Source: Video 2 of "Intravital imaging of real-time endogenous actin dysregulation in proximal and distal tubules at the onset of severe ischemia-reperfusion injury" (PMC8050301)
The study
The authors deliver a plasmid encoding EGFP-actin to the kidneys of living male Sprague-Dawley rats by hydrodynamic injection into the renal vein. Two weeks later they clamp both renal pedicles for 60 min, release the clamps, and image the exteriorised left kidney of the anaesthetised animal by two-photon microscopy.

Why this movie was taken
It follows one field of proximal and distal tubules in a rat that received both the gene delivery and the clamping, and shows portions of the first 60 min after blood flow was restored. Single panel, 60x water-immersion objective, green and red channels merged. Green includes EGFP-actin; tissue autofluorescence also contributes, and is normally stronger in proximal than in distal tubules. The paper warns of small field shifts from breathing. No clock or scale bar is visible in the frames supplied; the frame interval is not stated.

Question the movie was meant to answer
What happens to EGFP-actin fluorescence, the tubule walls and the tubule lumens during early reperfusion, and do proximal and distal tubules behave alike?

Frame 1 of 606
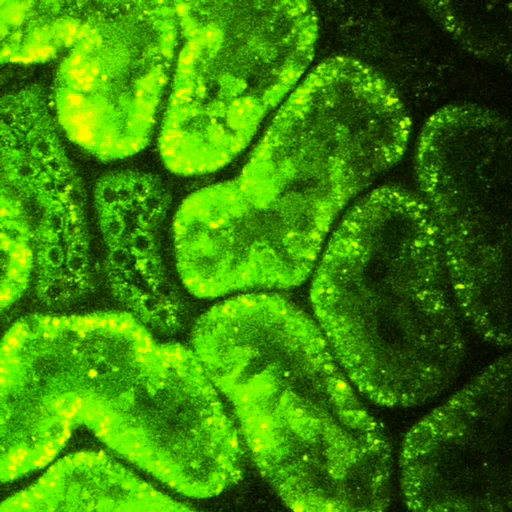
This is the cortex of a living rat kidney, where epithelial tubes lie against capillaries in the narrow dark spaces between them. Proximal tubule cells normally reclaim most of the filtrate. An actin-cored brush border lines their lumen, and mitochondria fuel sodium pumps in their basolateral membranes. Distal segments have no such brush border and fine-tune salt. Clamping stops the oxygen supply, and in other ischaemia work ATP loss makes proximal actin leave the microvilli and loosens cell attachments. The experiment asks whether returning blood repairs or extends that damage, and whether both segments respond alike.

The wide, bright profiles are probably proximal: puncta bright in both channels, likely autofluorescent lysosomes, crowd toward their basal side. The two dimmer profiles at left, with rings of signal around dark round nuclei, are probably distal. EGFP-actin cannot be separated from autofluorescence by brightness alone, and the dimmer tubules on the far side may express less or lie deeper.

The proximal tubules may already be injured. Few have a clear, open lumen; hazy signal and irregular lobes occupy their centres, which fits swollen cells, shed apical blebs or collapsed lumens, and no sharp brush-border line is visible. The distal profiles look orderly, but nuclei fill them with no lumen between, so the optical plane probably skims their wall. A similar grazing cut could explain some of the proximal haze. All outer outlines remain smooth and continuous, so the tubes are intact.

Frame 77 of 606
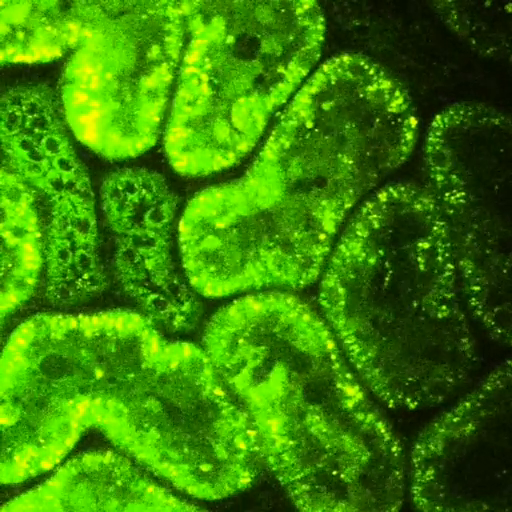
Proximal tubules are still remodelling inside intact walls. Round, sharply edged bodies that exclude the signal have appeared within several of them: a large one in the upper tubule, one beside the ragged cleft of the lower central tubule, and a fainter one in the bent tubule at lower left. They last for tens of frames, so they are not flicker. The large one is not fixed: once rounded, it slides along the tubule's core by more than half its own width while the walls beside it hardly move, so it probably lies loose in luminal contents. It is about twice as wide as a distal nucleus, so a bare nucleus is unlikely. The bodies are probably fluid-filled blebs or vacuoles, formed when ATP-starved cells cannot pump out sodium and their weakened actin cortex no longer restrains the membrane; rounded, detached cells remain possible.

Haze still fills the proximal centres, which fits cytoplasm or debris in the lumen, and the bilobed tubule's central cleft has narrowed. No open lumen or brush border has returned, and overall fluorescence shows no clear fall.

Distal cells keep their orderly rings around dark nuclei; the altered nuclear pattern is probably a slight focus shift. So far the visible change is mainly proximal.

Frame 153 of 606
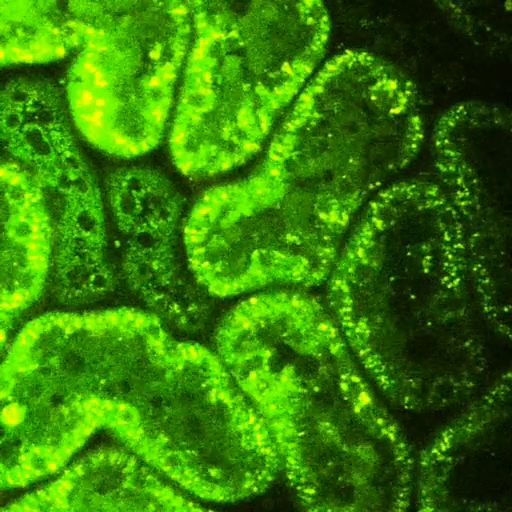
Material in the proximal lumens now separates more clearly from the surrounding epithelium. In the bilobed and bent tubules, a brighter, granular band of cells rims a dimmer, hazy core. In the lower central tubule the cleft has gradually darkened, probably as swollen apices or debris shift and fluid collects. The cores remain hazy, so these lumens are probably still packed with shed cytoplasm, and no sharp brush border has returned.

The large excluded body in the upper tubule keeps sliding along the tubule's core to the edge of view, much farther than its walls move, so it is probably a bleb or detached cell carried in luminal contents, although a change of focal plane could contribute. Smaller bodies come and go in the bent tubule.

Diffuse signal slips in both segments, by roughly a tenth in several proximal cores and a similar amount in the central distal profile, so this is not a distal event. The distal pattern changes mainly because the plane is moving: the largest new dark space in the central distal profile is a gap opening between two parts of the tubule, not a vacuole, and the en-face nuclei are dropping out of view. Outer tubule walls stay continuous.

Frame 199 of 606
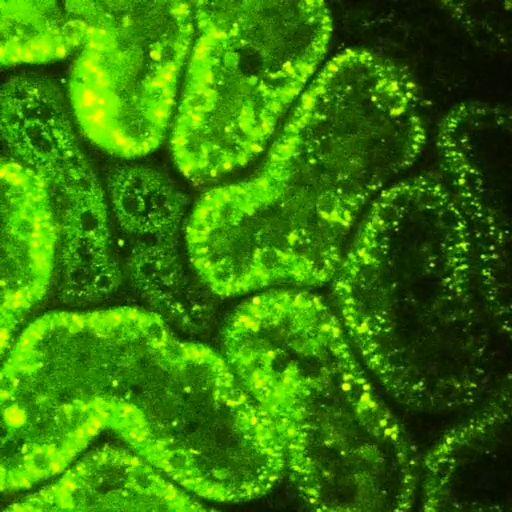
Material is still being rearranged inside the proximal lumens, with no sign yet of a rebuilt brush border. A new round body that excludes the signal appears in the upper tubule while its walls hold still. It opens as an irregular dark patch, reaches almost full width within about ten frames, then rounds up without growing further, at about the place and size of the earlier body there. It is probably a bleb, vacuole or detached cell, though arrival from another focal plane is possible. In the lower central tubule, the cleft breaks into small rounded pockets separated by bridges of cytoplasm, so it is not simply opening as I suggested earlier. The bent tubule's core becomes smoother, and a few bright granules appear within it, perhaps lysosomes released from damaged cells. By contrast, the dim tubule on the far side loses most granules from its centre, through either local clearance or movement out of focus.

The central distal tubule, one elongated profile at the start, now reads as two: a round cross-section above and a second profile below, with interstitium between them. A tube does not divide like this, so the plane has passed from its outer wall toward separate limbs of a bend. That explains the changing dark spaces better than vacuolation. All tubule walls stay continuous.

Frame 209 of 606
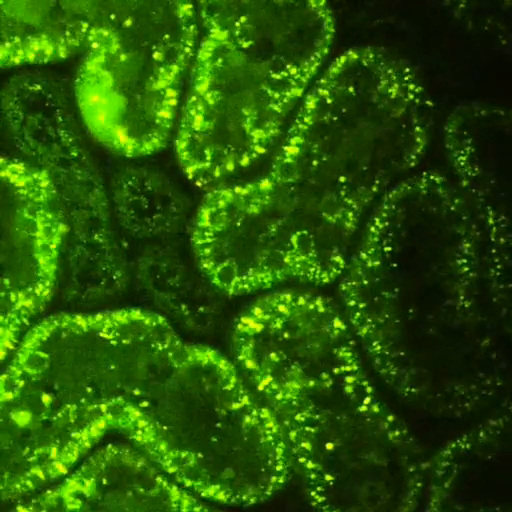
The tissue darkens in one step, and the cause is the imaging, not the cells. Two breaks underlie it. First, cell texture and focal plane change across a gap between recorded portions. Then, a few frames later and with the tissue in the same place, mid-brightness signal everywhere drops to about two-thirds within a frame or two. Proximal cells, distal cells and both detection channels fall by the same factor, which fits a change of laser, detector or display setting. Granules seem to persist because many were beyond the display's maximum beforehand. This step therefore says nothing about EGFP-actin breakdown.

With less saturation, one group of cells in the upper-left proximal tubule stands out as smoothly bright and bulging toward the lumen. These cells probably express more EGFP-actin than their neighbours, as patchy gene delivery would produce.

In the lower central tubule, the rounded pockets and bridges have given way to a hazy core between granular walls, and the upper tubule's round body is no longer distinct. Debris may have moved, or the plane may have shifted across the gap. Distal cells are now faint, but proximal and distal walls remain continuous, and no sharp brush border has returned.

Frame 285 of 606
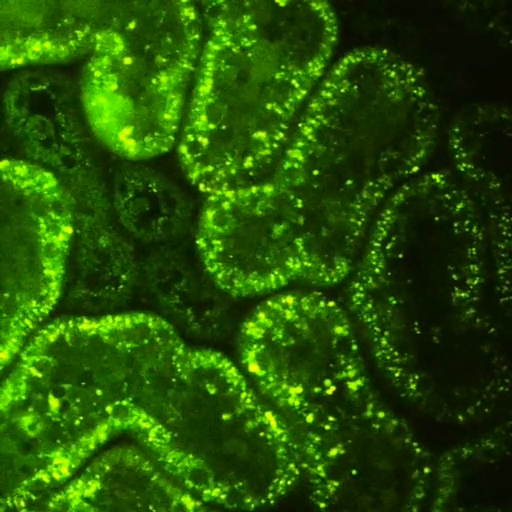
The proximal epithelium is now changing slowly and locally, while its diffuse signal keeps slipping. After the abrupt change of setting, the field loses only about 5% overall, but the cores of the bent, left-hand and lower central proximal tubules lose about an eighth; of the distal profiles, the central one fades by about a tenth and the upper-left one hardly changes. Gradual loss or bleaching of label, clearing of luminal haze and focus drift could all contribute. The bright cell group in the upper-left proximal tubule still holds its label, although its luminal bulge is less sharply lobed.

In the bent tubule, a dark round body beside a bright granule becomes larger and clearer, probably a vacuole or bleb within cells or shed material. Along its upper wall, a lens of dim cytoplasm gradually separates the basal granular band from granules nearer the lumen. This fits local swelling, though a slow focus shift could also expose it. Most proximal cores stay hazy, with no sharp brush border.

The upper-left distal profile shows a clearer dark space, probably its lumen coming into the plane, while its neighbour keeps its dark centre. Distal cells thus remain faint but organised, and tubule walls in both segments stay continuous.

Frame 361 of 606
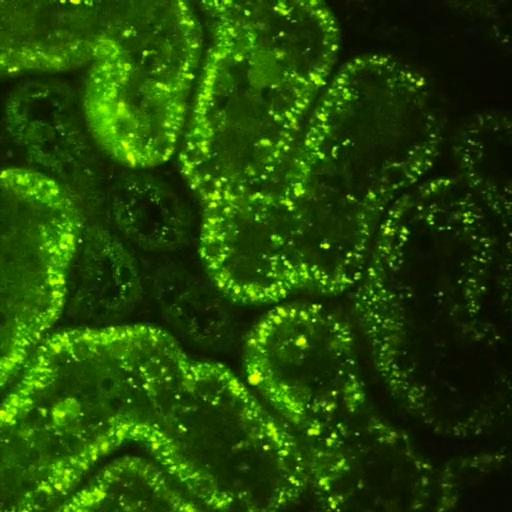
Material in the proximal lumens is now rounding into discrete bodies. In the bent tubule, the bright granule and its dark neighbour give way to a compact, smoothly labelled globule, while small dark vesicles persist in the surrounding haze. This looks more like a detached cell or bleb than the simple enlarging vacuole I described earlier. The upper tubule's core holds a similar, sharper globule. Granules also spread through the bent tubule's core, perhaps from broken cells. A short break between recorded portions falls in this interval, but the granule and its neighbour look the same on both sides of it, so the globule forms, or comes into focus, afterwards. The tissue also starts to drift faster, so a focus shift contributes.

The bright cell group in the upper-left proximal tubule gradually loses its even label and looks more granular, like its neighbours. That could be EGFP-actin loss or leakage from injured cells, though the shifting plane is an alternative. Diffuse signal falls by about a tenth overall, in both segments.

The left distal profile, once a single long strip, now shows two separate rings with dark centres, one beside the left-hand proximal tubule. This is a deeper cut through two limbs of a tube, with lumens now visible. Distal cells shed no comparable globules. Walls of both segments stay continuous, and no sharp proximal brush border has returned.

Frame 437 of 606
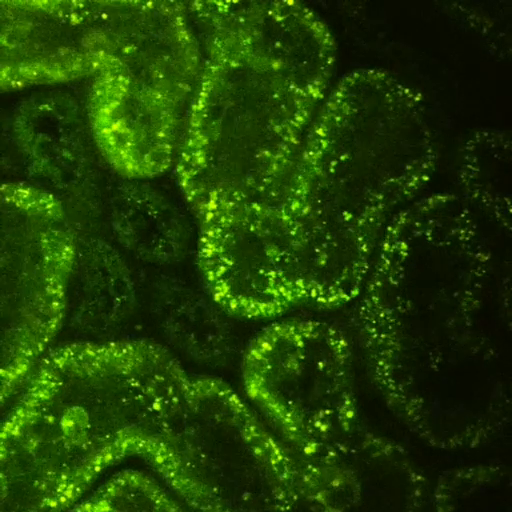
The bent proximal tubule now holds debris of two kinds. Its globule becomes rounder and sharper-edged, with a bright granule at one side, and moves only as far as the walls around it. This fits a membrane-bound bleb or detached cell that has trapped a lysosome and is probably lodged against, or still tethered to, the epithelium. Farther along the same tubule, a bright clump appears in the core, creeps along for about fifteen frames while the walls barely move, and is gone. The lumen is therefore not uniformly still, and the globule alone is poor evidence for blockage; drift through the focal plane could also explain the clump's brief visit.

Elsewhere the focal plane is probably sliding: the lower central tubule loses its bright basal and luminal granules at different times, the upper tubule's globule fades, and the bent tubule's upper wall turns from granular to smooth. The upper-left proximal tubule again looks more diffusely bright, including its labelled cell group, so the label loss I raised earlier was probably focus, not leakage. Overall, however, diffuse signal slips further in both segments.

Distal profiles stay faint and free of globules; one dark centre narrows, perhaps from the same shift. Walls remain continuous, and no sharp proximal brush border has returned.

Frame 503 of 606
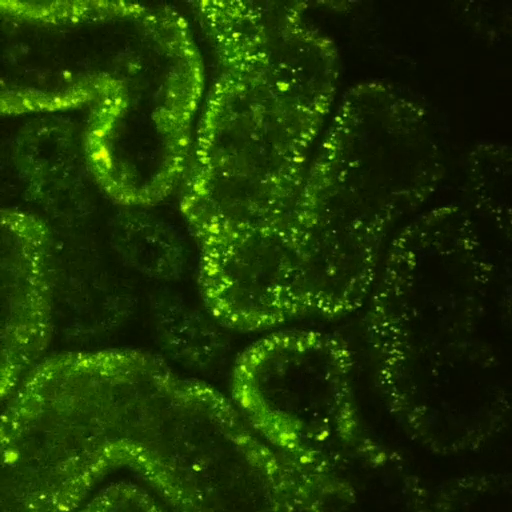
Two proximal tubules now show open, dark lumens bounded by a continuous epithelium. In the upper-left tubule, haze fades from the centre first, then the lumen sharpens and holds steady; the lower central tubule clears similarly. Returning filtrate could be flushing debris out, but granule patterns and tubule outlines change together across the field, so the focal plane has probably moved from a grazing cut through the wall to the middle of the tube. Some central haze I earlier read as shed material was therefore probably epithelium.

The clearer view still shows injury: a lobed mass projects from one wall of the upper-left tubule, probably a swollen apex or bleb, small bodies lie in its lumen, and no sharp brush border is visible. The opposite wall keeps strong label, arguing against wholesale EGFP-actin loss.

The bent tubule stays hazy, but its globule does not simply fade. A dark hollow opens inside it and widens until only a labelled crescent and its bright granule remain; then, within a few frames, the crescent is gone. It may have swollen and burst, or have been carried off, though the surrounding haze changes at the same moment, so the plane may have jumped. Distal profiles become fainter without visible blebbing, and visible tubule walls remain intact.

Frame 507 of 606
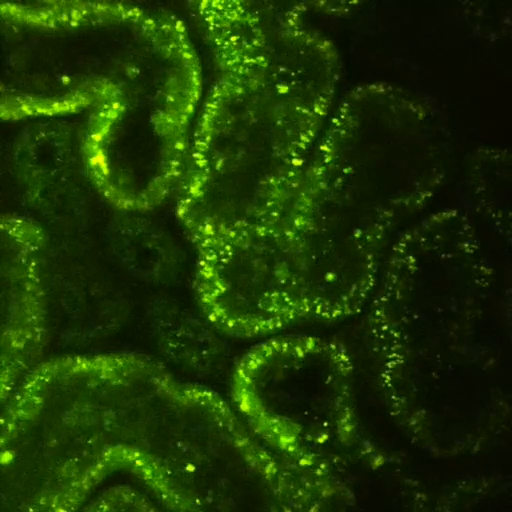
The proximal tubules have kept both their open lumens and their injury across a break in the recording of unknown length. In the upper-left tubule, the lobed mass still projects from the same wall, and the small bodies in the lumen have moved only as far as the epithelium beside them. They are probably attached to cells or sitting in nearly still fluid, which weakens my suggestion that returning filtrate was flushing this lumen.

In the bilobed tubule, a round body in the lower lobe is brighter and sharper, with a fainter one nearby, and the upper lobe's core is less hazy. These could be shed blebs or detached cells, but the gap and a slight shift of plane prevent me from saying that they formed now.

Proximal walls keep their label and stay continuous, still without a sharp brush border. Distal profiles remain faint, with dark centres and no visible blebs.

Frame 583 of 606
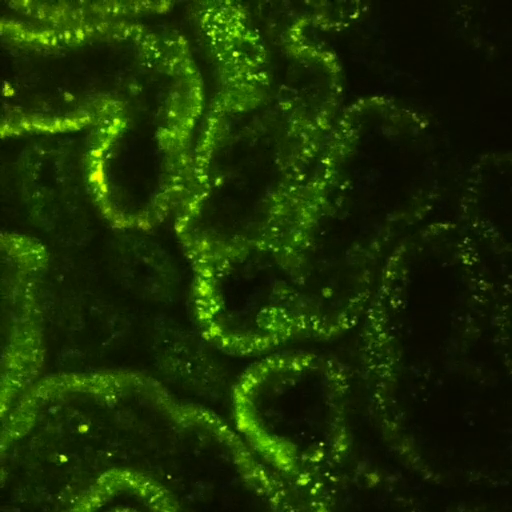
Debris is now travelling one way through the bent proximal tubule, so its lumen is not blocked. Two bright bodies, probably shed cell fragments carrying autofluorescent lysosomes, come into view near the crest of the bend and move side by side toward its left-hand limb; the first covers five to six distal-nucleus widths in about 28 frames while the walls shift very little. Pale globules, probably blebs, come and go around them, whereas granules near the inner wall stay put and are probably attached. Steady travel in one direction fits luminal flow better than breathing or focus, and my earlier idea of a stagnant lumen is wrong for this stretch.

Other lumens clear while the cells lining them still look injured. In the bilobed tubule's lower lobe, faint round bodies, probably shed blebs, appear early in the haze and then vanish, leaving a dark lumen. A granular, rounded mass on its lower wall stands out more sharply, which fits a swollen or partly detached cell still anchored to its neighbours. The far-side tubule also loses granules from its core. Granule patterns and outlines shift in many tubules, so a deeper or more central cut probably explains part of this clearing.

The upper-left tubule's small bodies still move only with its epithelium, though another has entered view. Proximal walls remain continuous and labelled, without a sharp brush border; distal profiles stay faint and show no blebs.

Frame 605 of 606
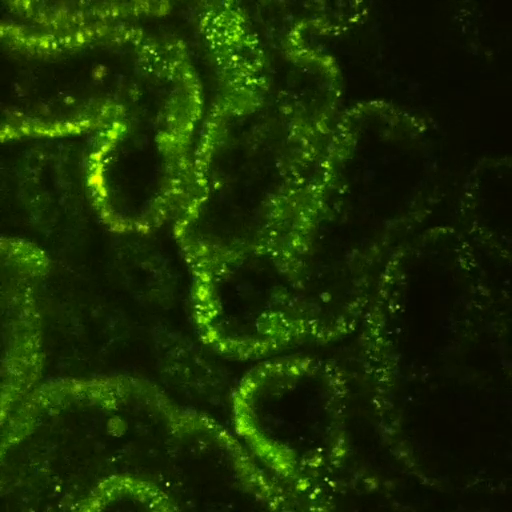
Loose debris is now travelling through at least two proximal lumens, so these tubes contain moving fluid. In the upper-left tubule, a bright clump, probably shed cell fragments with autofluorescent lysosomal material, hesitates and then advances along the lumen toward the bend while the walls stay put. A similar body then appears much farther along. It could be the same clump moving faster or a second one. This corrects my inference of nearly still fluid there: the smaller bodies near the walls stay put and are probably attached, but the clump is not.

In the bent tubule, the two bright bodies keep moving together down the left-hand limb, about four distal-nucleus widths farther, and are out of sight by the last frame, when a pale round globule, probably a shed bleb, comes into view behind them. Because both streams keep their direction, breathing alone is unlikely to drive them; returning filtrate is the likeliest driver, although nothing here labels it. The bilobed tubule's swollen mass stays anchored to its wall.

Proximal walls remain labelled and continuous, without a sharp brush border. Distal profiles stay faint and show no shedding, so visible injury remains mainly proximal as the movie ends.

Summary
Proximal tubule cells reclaim filtrate with energy-hungry sodium pumps and an actin-cored brush border, so losing oxygen should hit them hard. The frames lack a clock and sample the first 60 min of reperfusion in four portions, with gaps after frames 199, 301 and 503.

At frame 1, hazy, lobed material fills proximal centres inside intact walls; some is probably injury and some a grazing cut through epithelium. By frames 77–199, round bodies that exclude signal appear, and one slides along its tubule; they are probably blebs, vacuoles or detached cells. Just before frame 209, both segments and both channels darken together to about two-thirds, which is a change of imaging setting.

By frame 361, globules lie in hazy proximal cores; the bent tubule's globule later hollows out and disappears (frames 437–503). By frame 503, two lumens are dark and open, and others clear by frame 605, although a sinking focal plane contributes. Between frames 507 and 605, debris travels one way along the bent tubule and then the upper-left one, while swollen masses stay anchored to walls. No sharp brush border is seen. Distal profiles fade without visible shedding.

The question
The movie answers this partly. Apart from the setting change, diffuse fluorescence falls gradually in both segments: from frame 209 to 605 the field loses about half its signal, with proximal tubules losing roughly 40–70% and distal ones 55–65%. The bright granules lose much less, so the diffuse signal is preferentially affected. EGFP-actin loss fits, but clearing of luminal haze, bleaching and focus drift fit too. Both channels fall nearly in parallel, so they do not separate EGFP from autofluorescence.

Proximal walls stay continuous and labelled, and look thinner from frame 503; real thinning and a more central cut cannot be separated. Single distal profiles resolve into two cross-sections by frames 199 and 361, which shows that the plane really moves. Proximal lumens change from hazy to open, with debris.

The segments fade alike but differ in visible shedding, which I saw only in proximal tubules. Distal cells became too faint to judge subtle injury. Without an unclamped EGFP-actin control, ischaemia cannot be isolated as the cause.

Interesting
First, debris moves steadily one way through two proximal lumens late in the movie, while neighbouring bodies stay by the wall. Filtration may be restarting unevenly between nephrons. I am confident of the movement, but not of its driver. Injecting a filterable fluorescent dextran and timing its passage would test it.

Second, rounded masses stay anchored to otherwise continuous walls in the upper-left (frame 503) and bilobed (frame 605) tubules. They could be swollen apices that will recover or cells about to detach. In the study's other movie, round bodies in a dextran-filled lumen contain stained nuclei, so whole cells do bulge or come loose in this kind of injury. The fate of these masses is unknown; repeated z-stacks with membrane, nuclear and cell-death dyes would follow it.

Third, one proximal cell group stands out as smoothly bright once the display is no longer saturated (frame 209), then looks granular by frame 361. It may express more EGFP-actin, or resist losing it. I am fairly confident that it differs, but not why. Co-expressing a red reference protein, with spectral unmixing and z-stacks, would separate expression, autofluorescence and focus.

